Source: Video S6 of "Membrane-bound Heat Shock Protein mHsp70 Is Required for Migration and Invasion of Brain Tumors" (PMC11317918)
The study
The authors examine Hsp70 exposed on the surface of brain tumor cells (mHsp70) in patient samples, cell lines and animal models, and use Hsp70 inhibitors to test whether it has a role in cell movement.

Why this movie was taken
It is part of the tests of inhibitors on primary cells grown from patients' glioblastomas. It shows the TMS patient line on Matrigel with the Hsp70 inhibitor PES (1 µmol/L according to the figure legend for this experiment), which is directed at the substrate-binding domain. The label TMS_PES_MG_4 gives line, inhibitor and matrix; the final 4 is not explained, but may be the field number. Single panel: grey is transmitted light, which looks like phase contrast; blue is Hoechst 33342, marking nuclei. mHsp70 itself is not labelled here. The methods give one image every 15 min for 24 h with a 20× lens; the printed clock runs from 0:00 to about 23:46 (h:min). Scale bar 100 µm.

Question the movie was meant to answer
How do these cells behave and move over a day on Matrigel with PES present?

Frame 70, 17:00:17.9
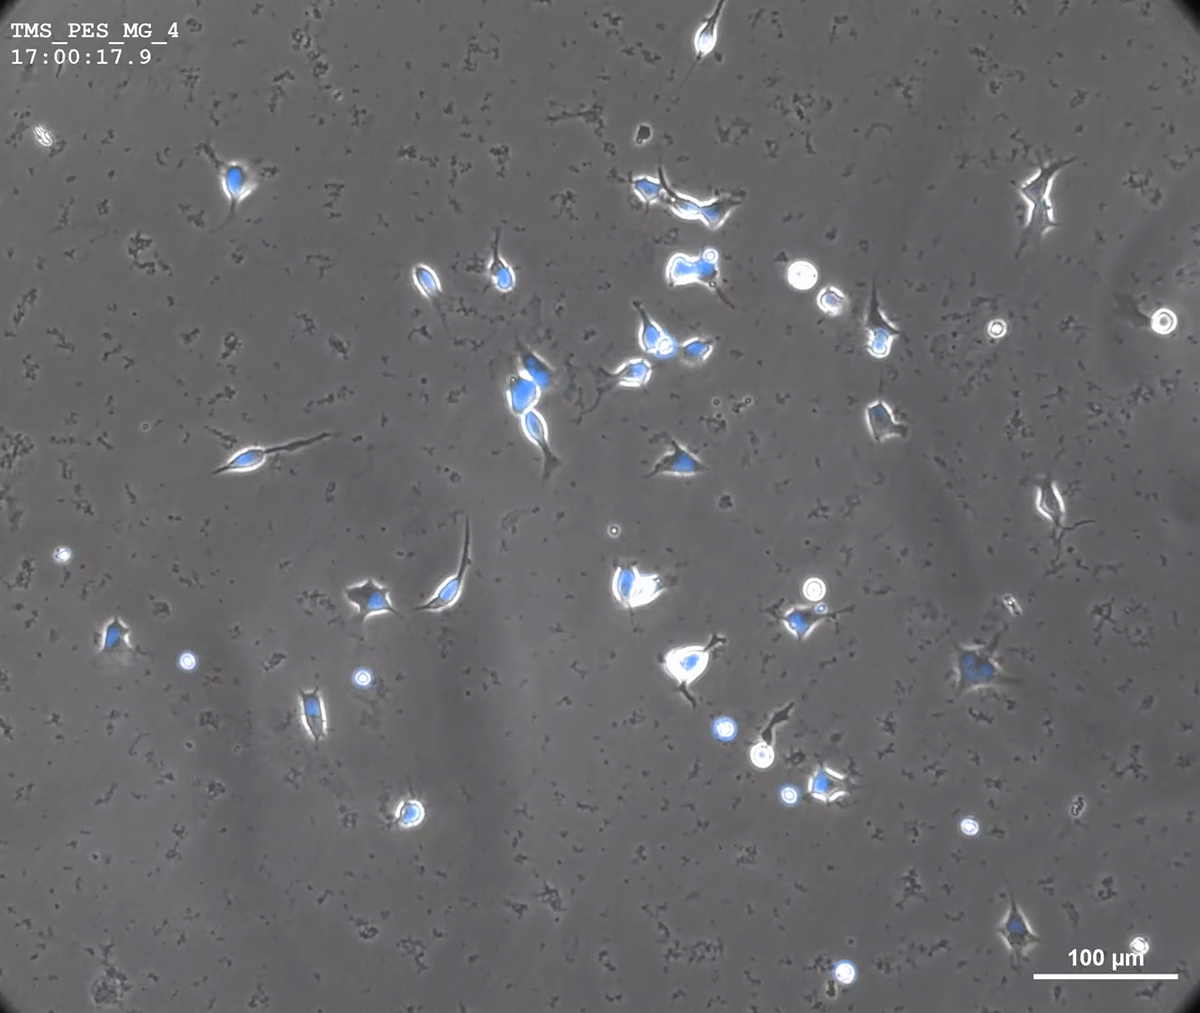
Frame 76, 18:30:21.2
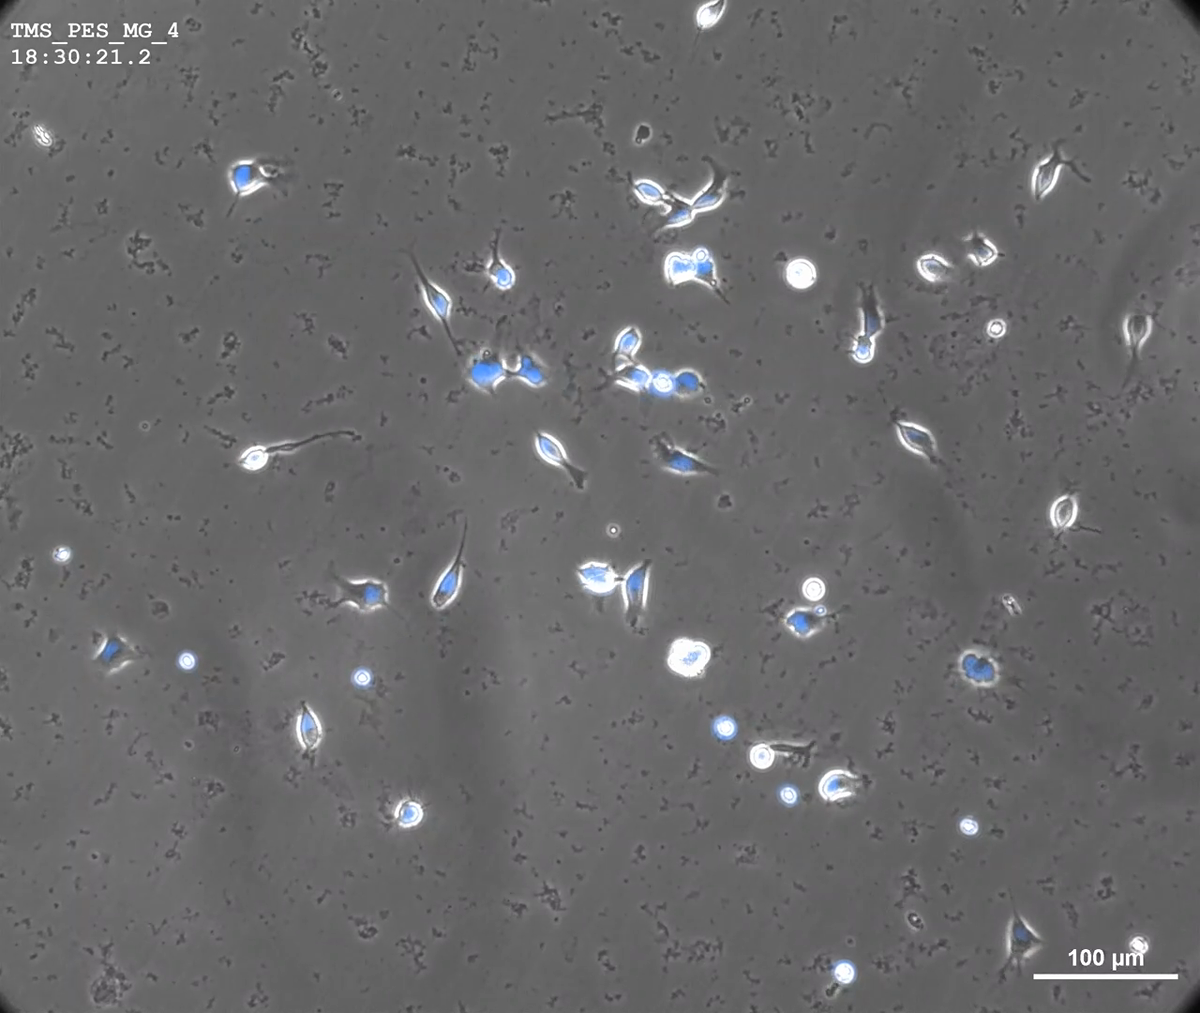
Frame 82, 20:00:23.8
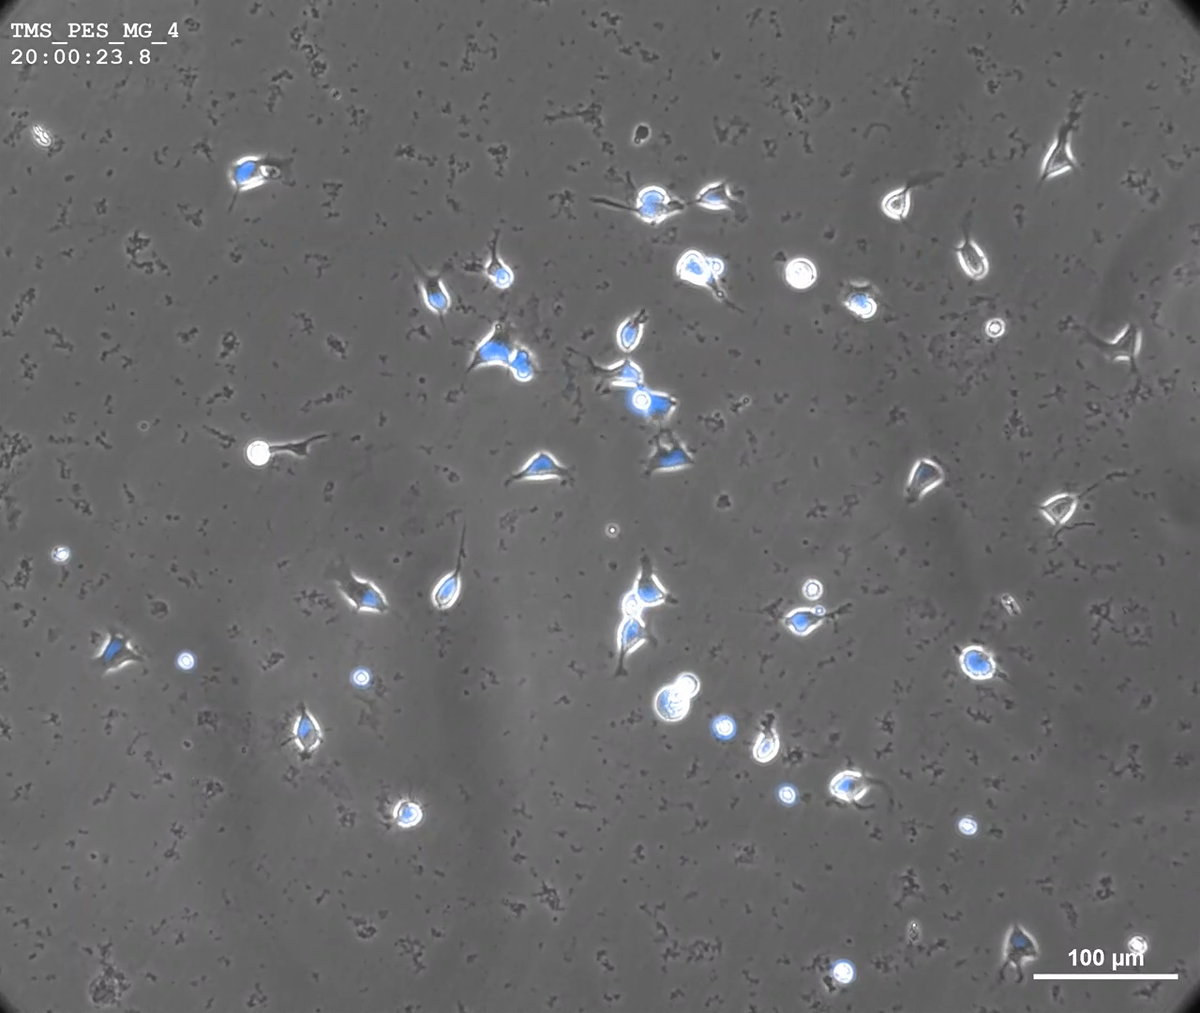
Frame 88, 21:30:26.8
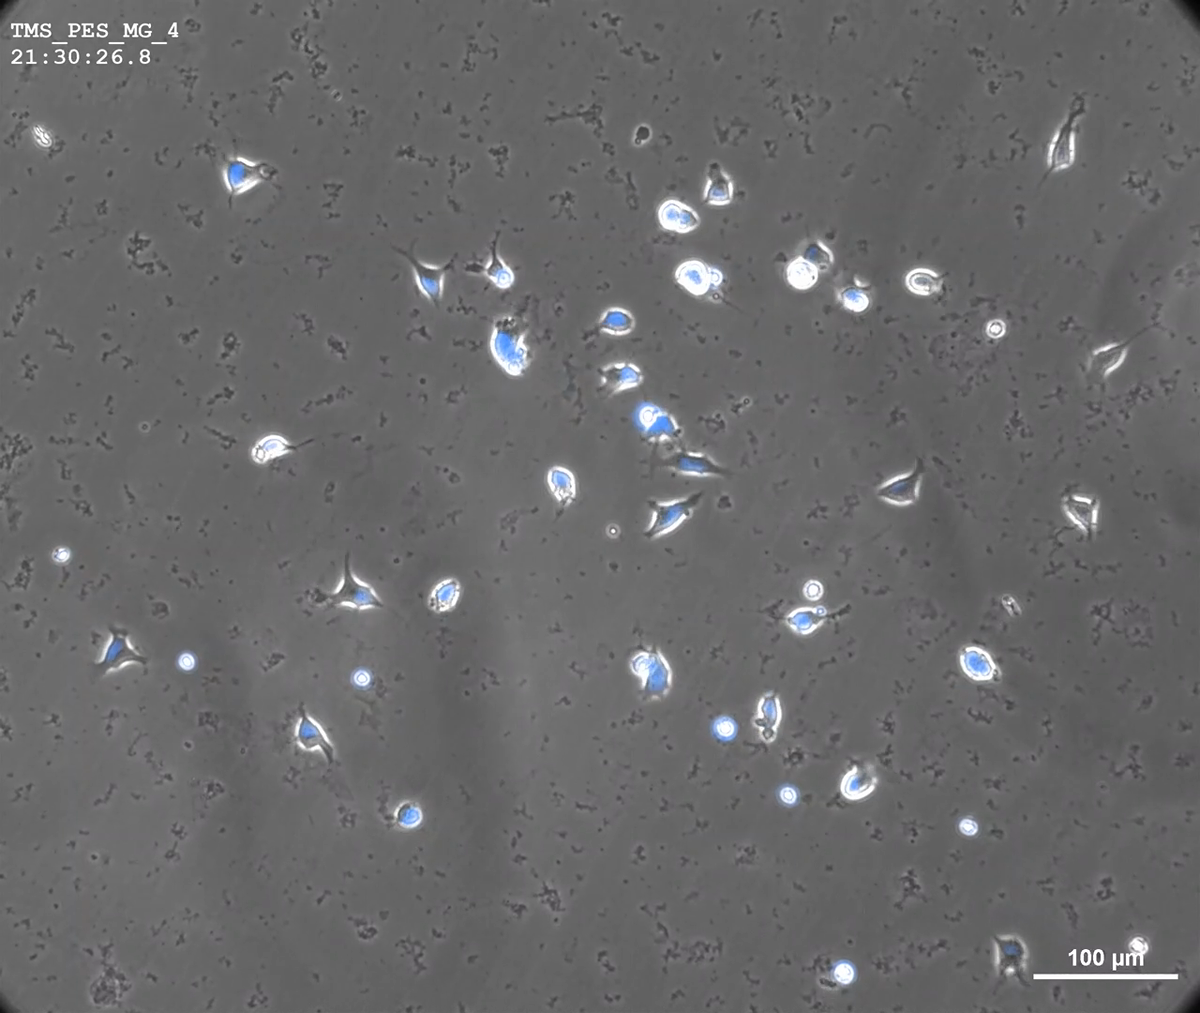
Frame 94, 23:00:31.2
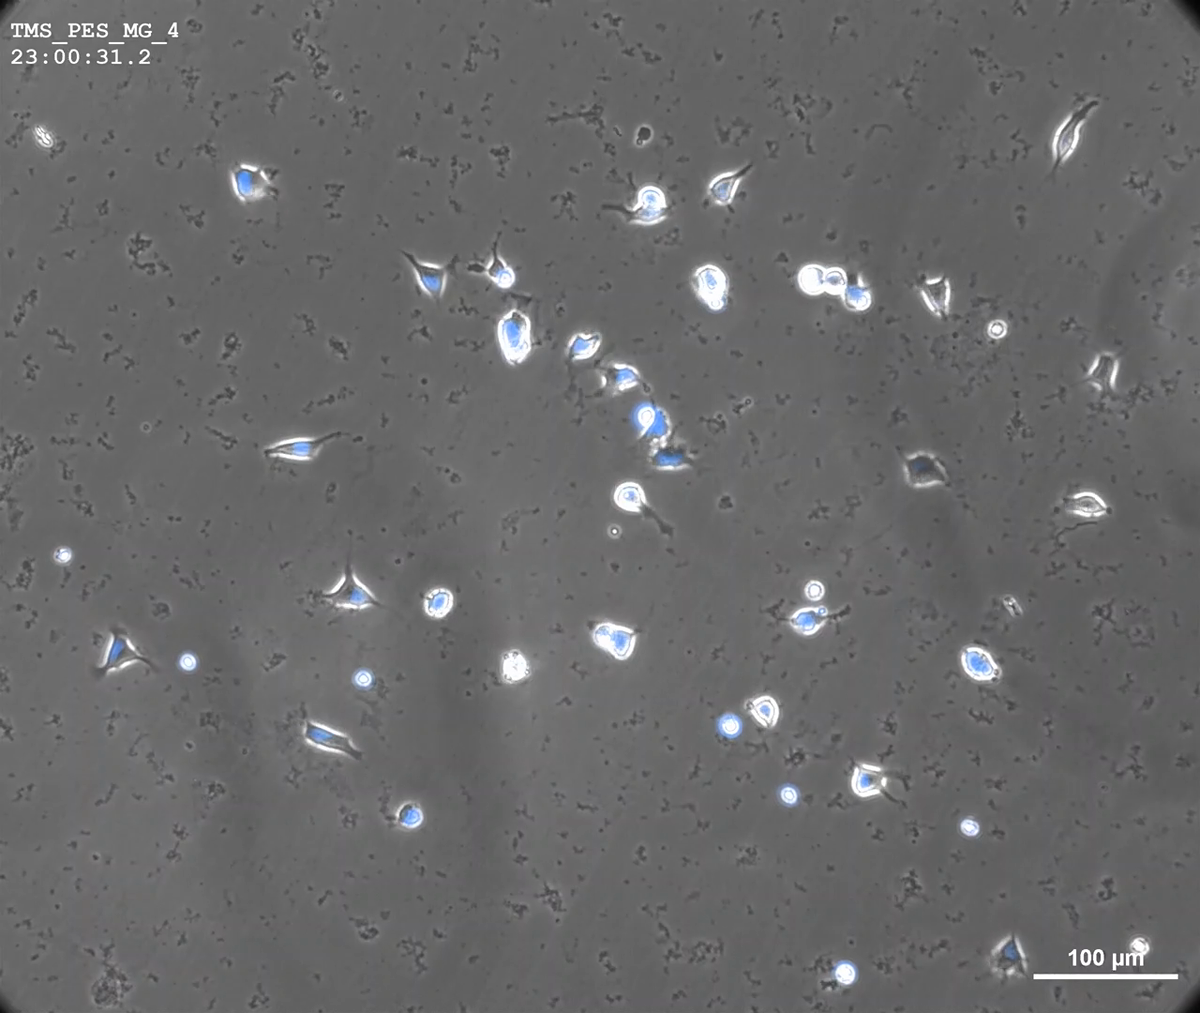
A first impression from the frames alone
Weakly Hoechst-stained cells seem to escape the late slowing. Seen: tracked Hoechst-bright nuclei slow from a median of about 8 to about 4 µm per hour. Late in the movie, several of the fastest moves come from cells with little Hoechst signal: the compact migrant (about 55 then 50 µm/h, 15:15-18:30), an upper-right cell after 17:30 (about 45 µm) and another at 20:30-21:30 (about 70 µm). Established: excited Hoechst can damage DNA and stress cells. Inference: part of the slowing may be a cost of dye plus light rather than of PES, or low staining may mark a different, more motile cell state. Either way, tracking nuclei by Hoechst would leave out the cells that stay fast. These cells were noticed partly because they moved, so selection bias is possible.

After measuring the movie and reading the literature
Weak nuclear stain mostly reflects position in field
Fast cells that look weakly dyed late in this movie are mostly seen in the dim upper-right of the picture: in both tracked segments that crossed into or out of that area, the same nucleus changed between blue and nearly colourless, so weak dye does not mark a separate kind of fast cell.

What could not be tested comes first: there is no Hoechst-free, light-free or untreated Matrigel movie and no flat-field image. The cause of the slowing, and whether the dim region reflects weaker excitation or weaker detection, stay open.

The slowing and the fast moves are real. Tracking cells regardless of stain gives a fall in median hourly displacement from 10.2 to 5.3 µm/h. The fast moves measure 45-66 µm/h for the compact migrant and 69 µm/h for the later mover. They come from two cells, not three: the cell that leaves the upper-right pair touches the compact migrant at frame 77, and one of the two becomes the later mover.

The staining difference is mostly positional. In 2 of 2 segments crossing the field, the nucleus changed: 78 units to 21-29 going right, then 8-19 to 79-85 coming left. Light from the round cell is excluded, since its surroundings read 2-4 before arrival. Depending on who left the contact, this is two cells or one cell changing both ways. In 3 of 3 automatic crossing tracks the right side was dimmer, and a left-out position map got the direction right in 16 of 20 tracks. Control movie S4 has the same direction of fall-off.

Evidence against is not absent. Four of 20 tracks disagree, the S4 map predicts within-cell changes only weakly (rho 0.24, p=0.08), and a within-cell fit was poor. S4 dims twofold, this movie nearly to zero; a display black level would reconcile them but is inferred.

Stain does not predict slowing by cell (interaction CI -0.23 to 0.11; late rho -0.23, p=0.21, n=32), though pooled late steps are faster for weak cells (7.8 against 4.3 µm/h). Six upper-right tracks were faster late (8.7 against 5.1, p=0.043 uncorrected) but had slowed too, from 13.7. One of four windows relates speed to field dimness (p=0.03). Without PES, S4 shows no slowing and no left-right difference, on another matrix. A light-dose contribution therefore remains possible but weak.

One practical point stands: 63-84% of upper-right steps show little displayed nuclear signal, against 2-7% elsewhere. Leaving them out moves the late median only from 5.3 to 4.8, and the authors' raw images may retain it. The passages and Fig. 6 examined report no such check; the S11 plot could not be opened. Shading bias is well known. Verdict: imaging artefact plus selection.

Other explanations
1. Dye-low motile cell state. Against: at least one, possibly both, of the named cells is not stably low; no stain-speed relation at x<750, n=20. For: upper-right cells are somewhat faster. Not excluded for cells that stay far right. About 5%.

2. Dye-plus-light cost, dim side spared. For: late dose-map rho -0.38, p=0.03, n=32, 1 of 4 windows, uncorrected; late upper right 8.7 against 5.1. Against: 3 of 4 windows null; upper right nominally faster already in the first quarter; the 3 lower-right late tracks slow (5.3, 4.9, 0.9), though less dim; S4 speed does not fall (8.4-8.8 to 10.3-11.8 µm/h), left and right alike. S4 differs in matrix and density and links were capped at 14 px, so it does not exclude this. About 10% as a contributor.

3. Sparseness. Nearest-neighbour coefficient is -0.16 (CI -0.31 to -0.03), the opposite sign.

4. Selection and small numbers: three moves, two cells, one patch. Very likely contributes.

5. Slowing by PES, Matrigel, contacts or time in culture: cannot be separated.

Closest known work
Nearest, opened: PMC5472168, BaSiC: shading dims signal from centre to edge and biases single-cell time-lapse quantification. Same artefact; only its occurrence in this movie is additional, nothing new in kind.
PMC8718804 (opened): blue light alters PC3 motility, depending on intensity; no Hoechst or within-field gradient in passages read.
PMC11468280 (opened): Hoechst from 57 nM inhibits proliferation, 7-28 nM tolerated; authors recommend only 4x or lower objectives; passages read do not test motility.
PMC5097359 (opened): Hoechst-low side population in C6 glioma, by sorting; not shown here.
PMC4359755 (not opened): illumination correction for screens.

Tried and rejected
Within-cell quadratic map: R2 0.11, peak displaced; static bodies as standards: rho -0.21, n=7, blue partly clipped by halos. Correcting far-right stain: values at display floor. S5 intensity by position: contaminated by masks. Spill-over from the bright round cell: excluded. Drift up to about 6 px corrected. Background colour jumps at frames 31, 61, 71 are about 1 unit. Overall blue area falls late, so dye loss or bleaching adds to changes in time but cannot explain the late mover's rise. My first draft counted the movers as independent stable identities; the contact at frame 77 removes that certainty.

